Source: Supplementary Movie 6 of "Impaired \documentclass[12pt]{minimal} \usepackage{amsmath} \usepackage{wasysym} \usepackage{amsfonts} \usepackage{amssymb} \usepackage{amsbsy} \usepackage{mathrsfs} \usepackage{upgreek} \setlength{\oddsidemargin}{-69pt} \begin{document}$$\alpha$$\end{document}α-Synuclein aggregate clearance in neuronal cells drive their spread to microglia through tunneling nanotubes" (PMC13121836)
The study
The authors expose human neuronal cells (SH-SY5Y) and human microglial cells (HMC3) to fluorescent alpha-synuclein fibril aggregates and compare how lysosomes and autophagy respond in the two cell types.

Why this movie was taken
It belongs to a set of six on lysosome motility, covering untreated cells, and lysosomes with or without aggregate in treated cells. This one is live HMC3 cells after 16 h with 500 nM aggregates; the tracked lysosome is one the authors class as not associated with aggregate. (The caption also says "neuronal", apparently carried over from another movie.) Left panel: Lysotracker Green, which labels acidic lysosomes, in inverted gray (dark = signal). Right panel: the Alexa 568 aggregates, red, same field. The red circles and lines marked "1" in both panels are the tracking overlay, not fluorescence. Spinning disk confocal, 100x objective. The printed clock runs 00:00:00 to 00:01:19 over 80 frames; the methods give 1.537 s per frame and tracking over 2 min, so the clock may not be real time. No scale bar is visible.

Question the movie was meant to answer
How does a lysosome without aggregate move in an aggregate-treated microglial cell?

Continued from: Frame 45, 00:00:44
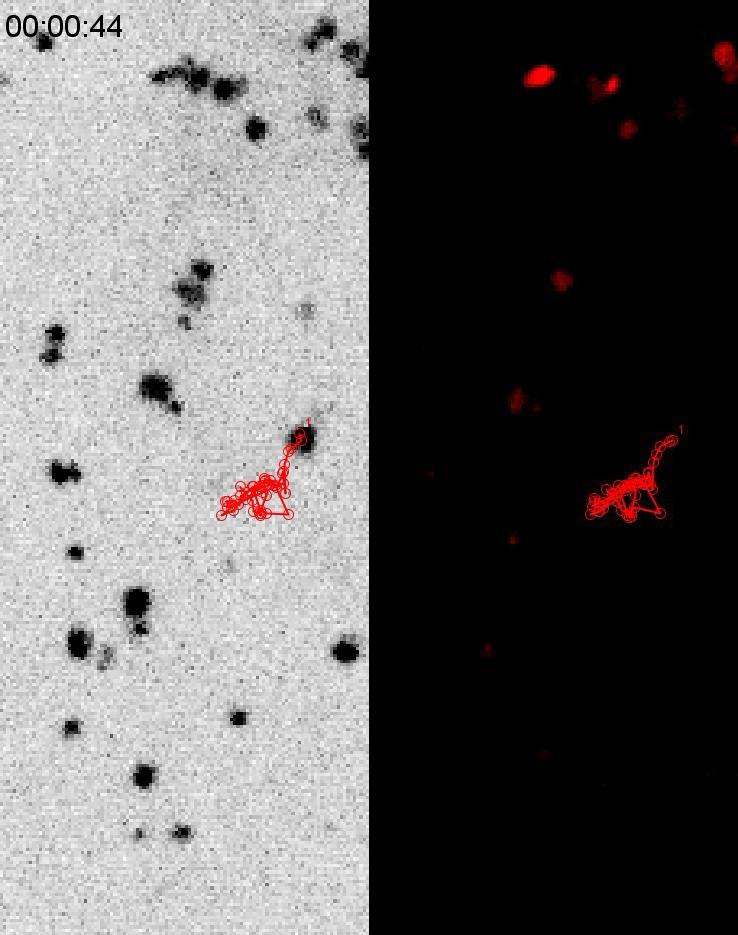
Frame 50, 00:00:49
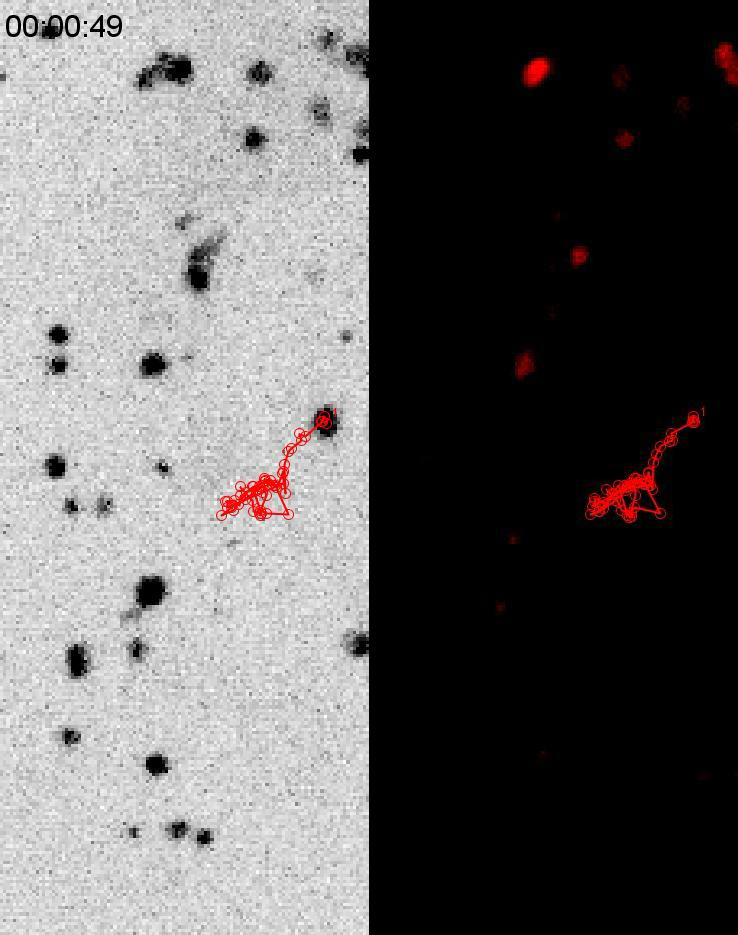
The tracked lysosome extends its excursion with one more burst, then parks. It holds still for a frame, steps about its own diameter farther along the new heading, and barely moves for the next three frames, a single motor-driven run ending in a tether or tug-of-war stall. It remains acidic, with no evident aggregate.

The merged-looking body above gives the clearest answer: it advances, stretches into two lobes and separates. One lysosome keeps the aggregate and stays, while the other travels to the upper cluster. That argues against the full fusion I considered; they were stacked or briefly docked, though transient content exchange remains possible.

Elsewhere, a small aggregate-free lysosome makes a long run of about five diameters in three frames and stops beside another. The faint-cargo compartment that had sped past the large lysosome now reverses and returns to it, its aggregate signal following, while the large lysosome's small neighbour moves away. Opposite movements this close together favour independent motors over flow.

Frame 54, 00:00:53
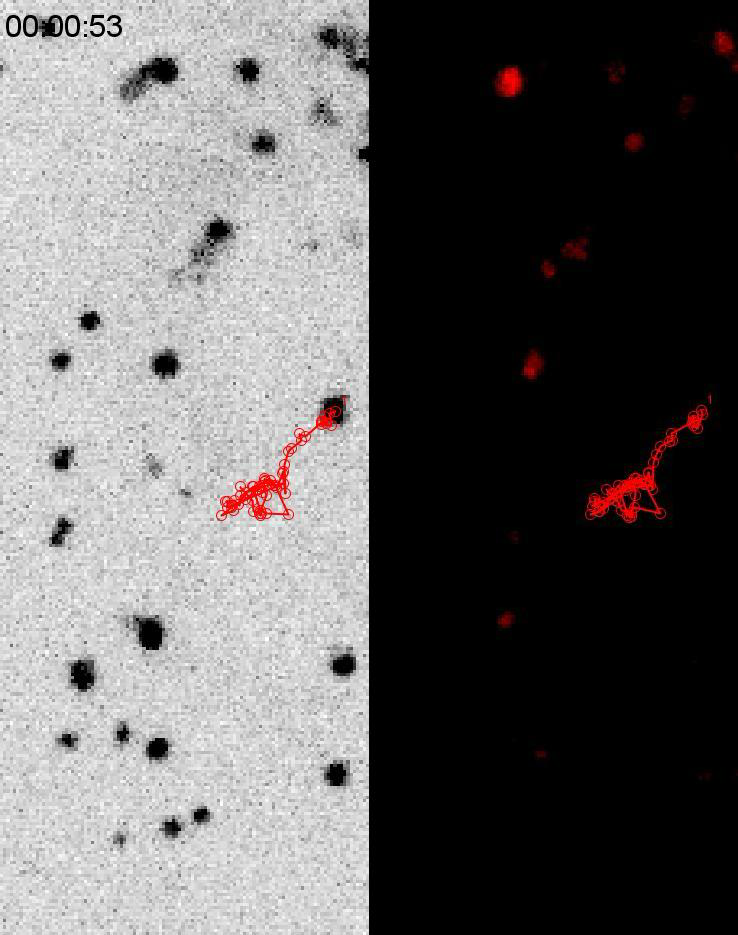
The tracked lysosome stays parked for about three frames, then creeps half its diameter further along the same heading. This fits a loose tether or a motor tug-of-war that has not fully released. It remains acidic, with no evident aggregate.

Its neighbours move independently. The large lysosome sits nearly still, then advances over a diameter in two frames, past its faint-cargo partner, whose aggregate barely shifts. The partner changes from leading to trailing but stays in contact, suggesting a flexible tether. The small lysosome that had left them runs several of its own diameters, slows and stalls near another. Two other small lysosomes close together and touch, still distinct.

In the upper cluster, the main aggregate signal appears beside a faint acidic punctum well behind the strong lysosome, then returns toward the cluster and ends as two dim spots along the pale tail. This favours several carriers moving or changing focus. The brightest aggregate likewise now overlies the patchy compartment rather than its darker neighbour, so cargo may favour less acidic members, though focus or a filled lumen could explain their pallor.

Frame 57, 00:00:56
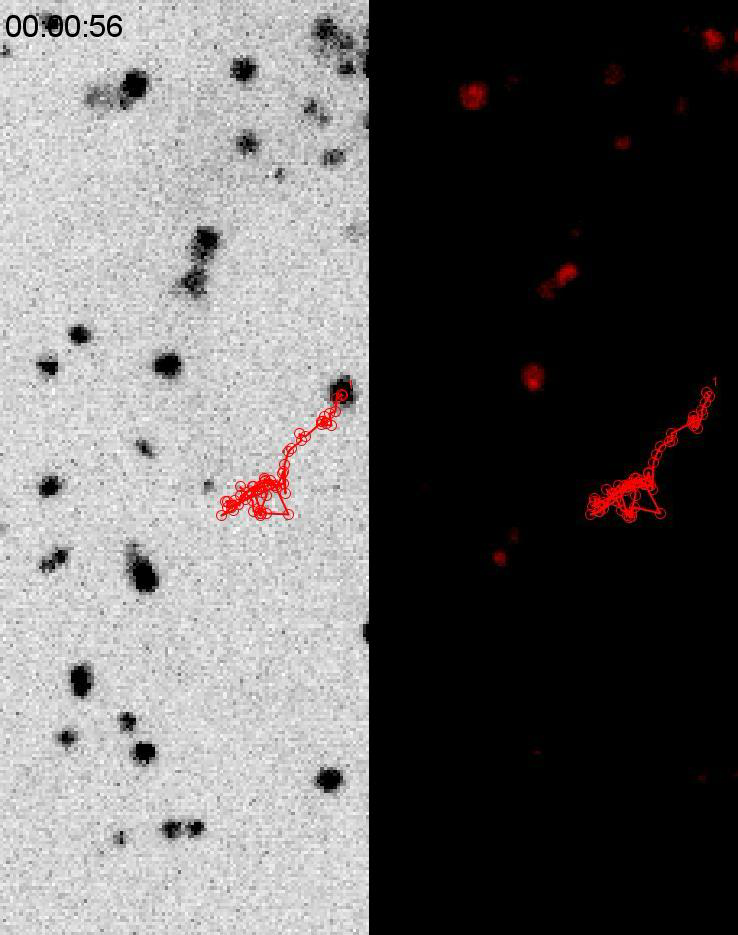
The tracked lysosome resumes its slow outing: it gains about two-thirds of its diameter in two shrinking steps, bending slightly from its earlier heading, then stops. This start-and-stop advance fits weak or opposed motors working against a loose tether. It remains acidic, without evident aggregate. A similarly dark, aggregate-free lysosome nearby makes a fast run of over a diameter, turns and leaves the field, so slowness is local.

The large lysosome and its faint-cargo partner give the strongest evidence yet of physical linkage. The partner pulls slightly ahead on a thin, pale connection; then both jump about two diameters in one frame, with the aggregate signal matching the step. The partner could be towing, but shared motors or a shared track also fit.

The top pair also shifts as a unit, its brightest aggregate staying on the pale member. Both signals weaken there at the end, so focus contributes, but the repeated pairing supports poorer acidification. The upper cluster stretches and retreats, its aggregate moving with the paler rear part.

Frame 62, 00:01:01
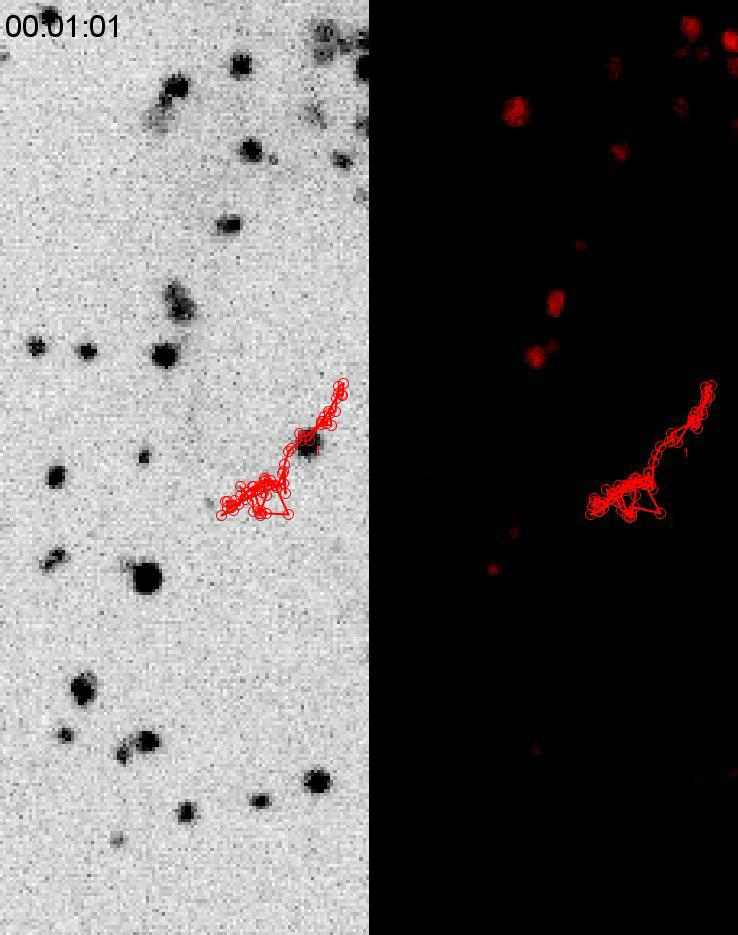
The tracked lysosome reverses and heads home. It holds near its farthest point for about three frames, then backs out in two growing steps, roughly 2.5 diameters in all, over the track it laid down going out. The return is faster than its outward creep, so the stall was not loss of transport: probably the opposing motor finally won on the same microtubule. It stays acidic, with no evident aggregate.

The upper cluster gives up its partnership. Its strong lysosome moves around the pale member, first to one side and then the other, then departs. The main aggregate stays with the paler body, so the two were separate organelles only transiently associated, and cargo still favours the less acidic one. The compact aggregate-bearing lysosome nearby remains strongly labelled, though, so cargo and pallor are not obligatorily coupled.

Farther below, a different pair of small touching lysosomes parts without fusing; one apparently shuttles several diameters out, back and out again. The two that had closed together at 00:00:53 stay joined, so contacts here vary in how long they last. The large lysosome and its faint-cargo partner stay nearly still.

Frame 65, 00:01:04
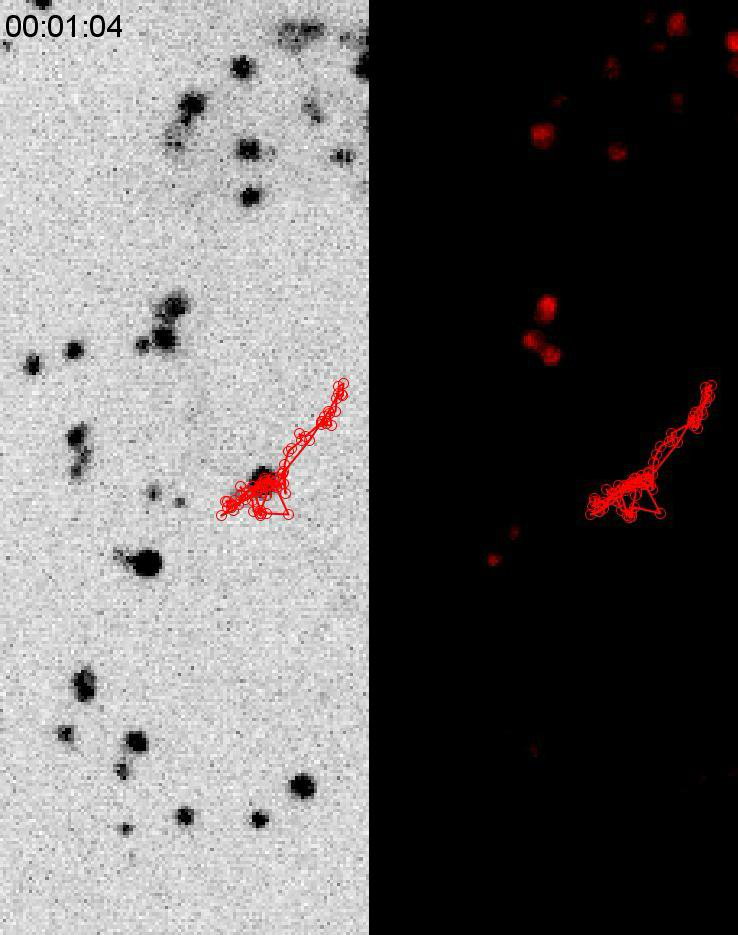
The tracked lysosome completes its return and rejoins its original diagonal. It takes one fast step of about 1.5 diameters back to the bend, turns onto the old route, then slows over two shorter steps. Using the same corner in both directions fits a microtubule crossing, though one curved track would also work. It remains acidic, with no evident aggregate.

Below, the stretched pair of small lysosomes disappears as a similar pair emerges several diameters away, trailing a dark aggregate-free lysosome. This is probably a long run, made in about one frame. The large lysosome and its faint-cargo partner creep together by only about half the large one's diameter.

The pale cargo-bearing body closes on the compact lysosome until they touch, while a small acidic vesicle emerges beside them. Their aggregates stay separate, so contact has not visibly pooled cargo. A third aggregate brightens just outside the clear Lysotracker signal; poor acidification or movement between exposures could explain it. The top pair again advances with its brightest aggregate on the pale member.

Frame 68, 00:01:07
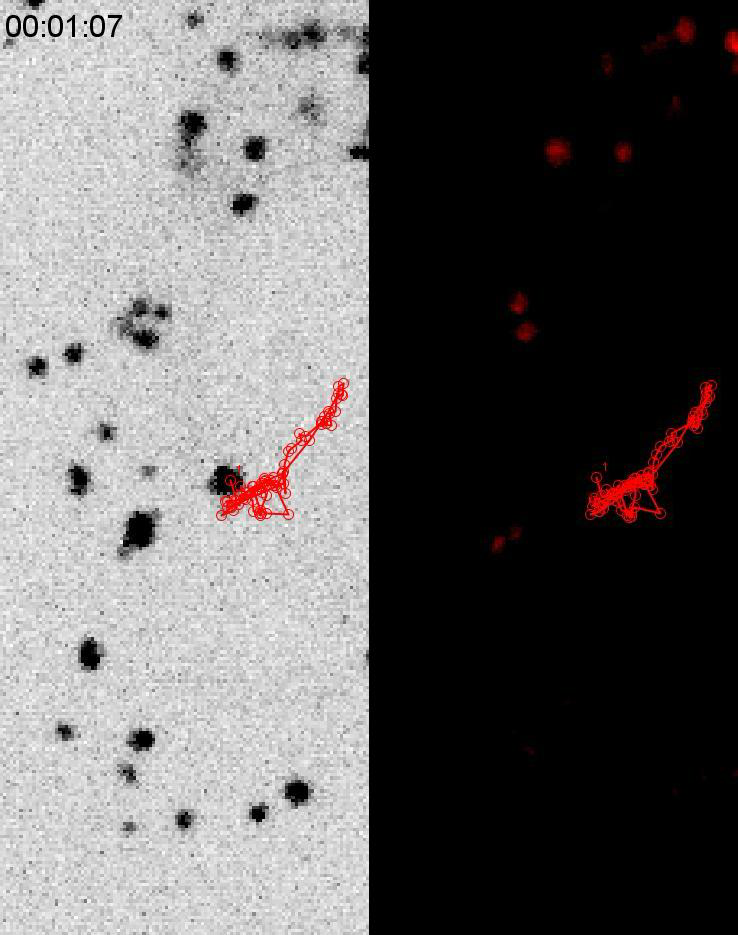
The tracked lysosome runs back down its old diagonal, then changes track. It advances a little under a diameter, makes a shorter step, and in the last frame turns sharply into territory it has not visited, by roughly two-thirds of its diameter. A microtubule switch near the end of its usual route would fit. It remains acidic, with no evident aggregate.

The large lysosome advances about a diameter, mostly in one step, while its faint-cargo partner swings from its side to its rear, its aggregate following. This supports a flexible tether. Another faint aggregate barely moves as the large lysosome comes to lie over it, so overlap alone does not show delivery.

The dark lysosome nearby runs the opposite way, about two diameters in a frame, and meets one small companion; the other probably departs the opposite way.

The upper cargo-bearing group shifts and loosens into several acidic puncta. Its three aggregate spots abruptly become two dimmer ones, too fast for degradation; focus or overlap is likelier.

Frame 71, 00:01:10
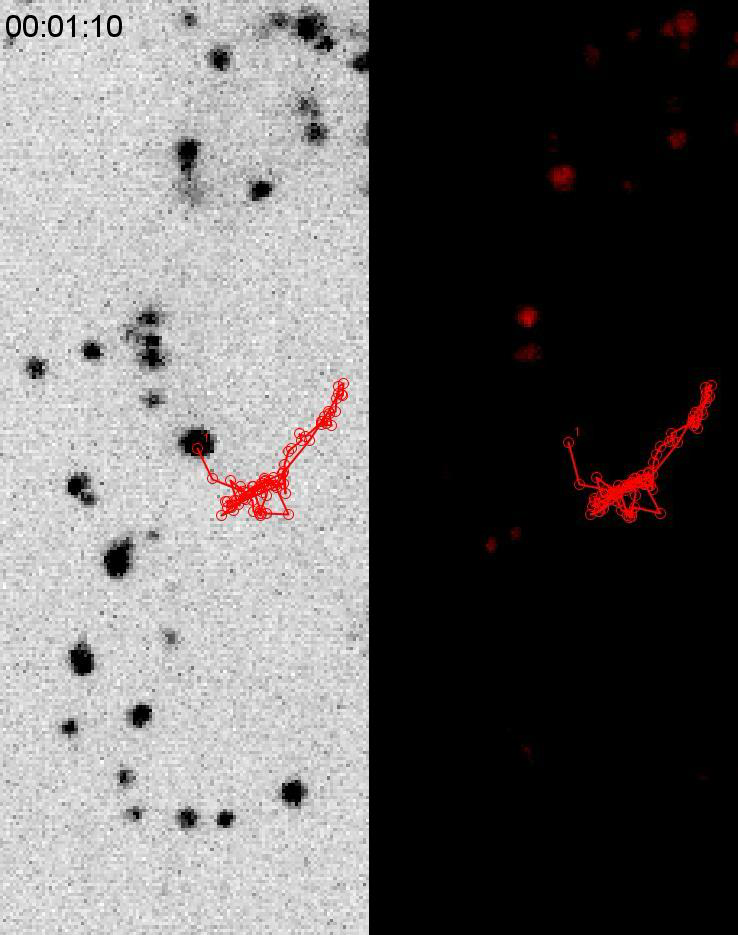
The tracked lysosome breaks out of its shuttling zone. It first slips back about two-thirds of its diameter, then runs outward by roughly one diameter and, turning again, by about one and a half more, one of its fastest steps, still moving fast at the end. Backing up before a new run has preceded earlier excursions too, which fits opposing motors resolving at a microtubule crossing. It remains acidic, with no evident aggregate.

The large lysosome moves almost oppositely and passes its faint-cargo partner, whose aggregate barely shifts, so here it is not being towed. The second faint aggregate also stays put, now beside a weak acidic punctum, showing that the earlier overlap was not lasting delivery. A pair of small vesicles runs past them, covering several of their own diameters before fading, probably through loss of focus.

Near the top, a strongly acidic lysosome carries its aggregate about 2.5 diameters, so cargo, acidity and motility coexist. In the upper group, the two aggregates approach, then separate, without visible pooling.

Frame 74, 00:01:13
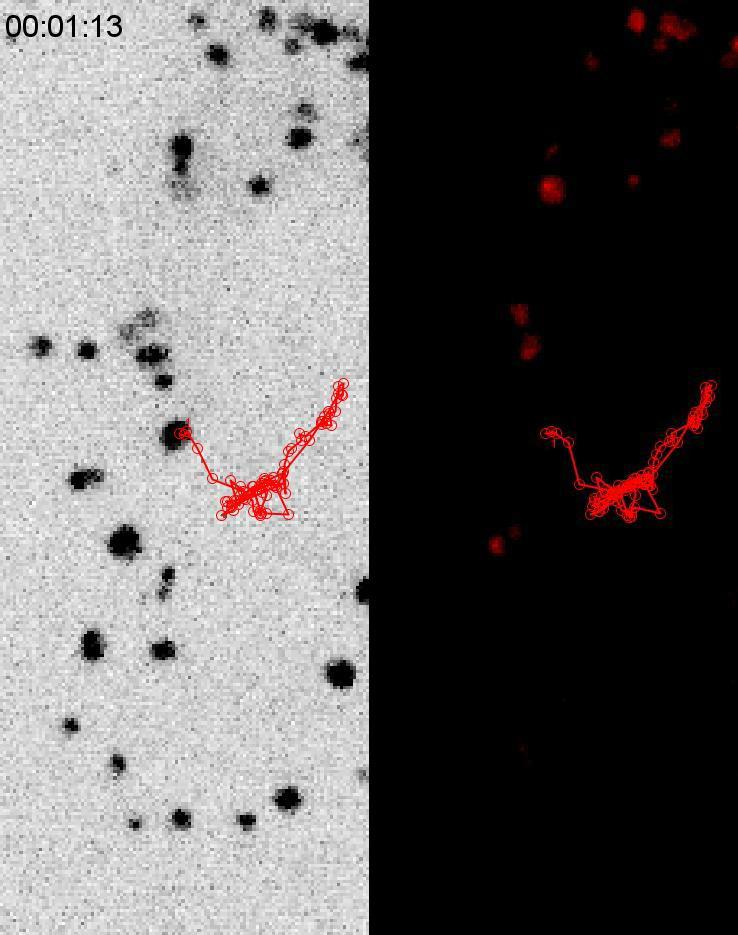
The tracked lysosome's breakout loses drive. It takes one further step of about three-quarters of its diameter, holds for a frame, then creeps less than half a diameter more on a flatter heading, as expected if the motors detached or met opposition. A pause before turning again fits a microtubule crossing. It remains acidic, with no evident aggregate.

A small acidic lysosome comes close to it, then runs back about three of its own diameters to the cargo-bearing group, so they meet without fusing. Lower down, another small lysosome likewise sits beside a larger one for about two frames and leaves. Two large aggregate-free lysosomes enter the field, so long-range transport continues.

The large lysosome moves over its faint-cargo partner, whose aggregate brightens but hardly shifts. Fusion or delivery is possible, but stacking misled us before. In the top pair, the brightest aggregate shifts but stays on the pale member, again supporting weak acidification or a filled lumen.

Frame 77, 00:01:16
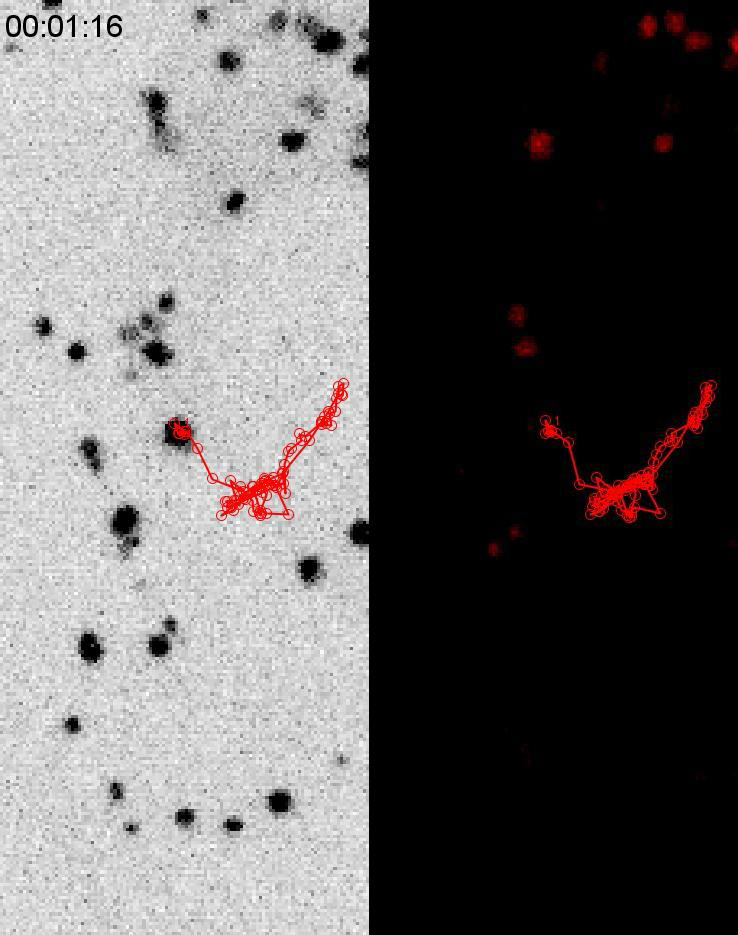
The tracked lysosome remains parked where its breakout ran out. After a frame almost at rest, it steps about half its diameter along the newer heading and slips straight back. That fits an elastic tether or a brief motor tug-of-war. It remains acidic, with no evident aggregate. Transport continues around it: a similarly dark, aggregate-free lysosome runs roughly four diameters in three frames, so the stall is local.

The large lysosome steps off its faint-cargo partner, which reappears behind it. The aggregate stays near the partner and dims, so the previous overlap was stacking or brief docking rather than lasting delivery. A small acidic vesicle waits, then probably runs about three of its diameters to dock beside another lysosome.

Near the top, the brightest aggregate travels nearly two diameters with the pale member, confirming cargo movement. A nearby acidic lysosome's small aggregate signal fades almost completely in one frame while Lysotracker stays strong, too fast for degradation; cargo probably left focus.

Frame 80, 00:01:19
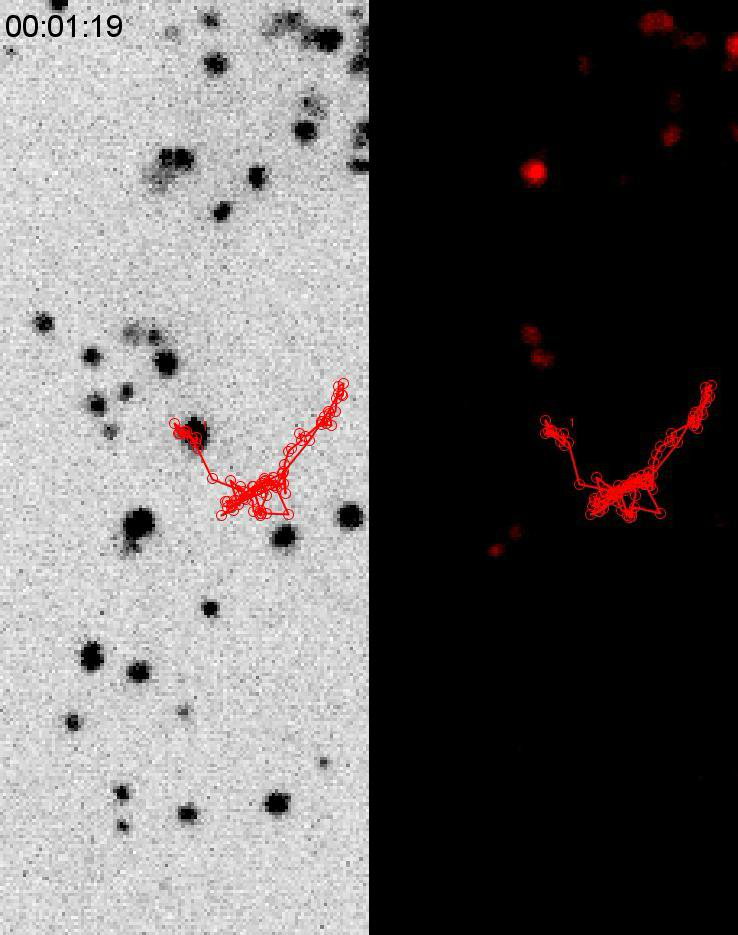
The tracked lysosome begins to retrace its breakout, but weakly: it backs up about one diameter in two shrinking steps, then swings to one side instead of continuing home. Slow reversal fits opposed motors on a loose tether. It remains acidic, with no evident aggregate. Nearby, an aggregate-free lysosome advances about 1.5 diameters and slows, while a small one probably runs more than ten of its diameters in three frames. The vesicles docked together to its other side separate, so they had not fused.

In the top pair, the aggregate brightens sharply as the partners swing around each other. It now lies between the pale member and its darker neighbours, so its host is ambiguous here.

Over the movie, this lysosome shuttles locally, pauses and makes occasional excursions. Prior fibril exposure has not abolished its motility, but one organelle cannot show that its transport is normal.

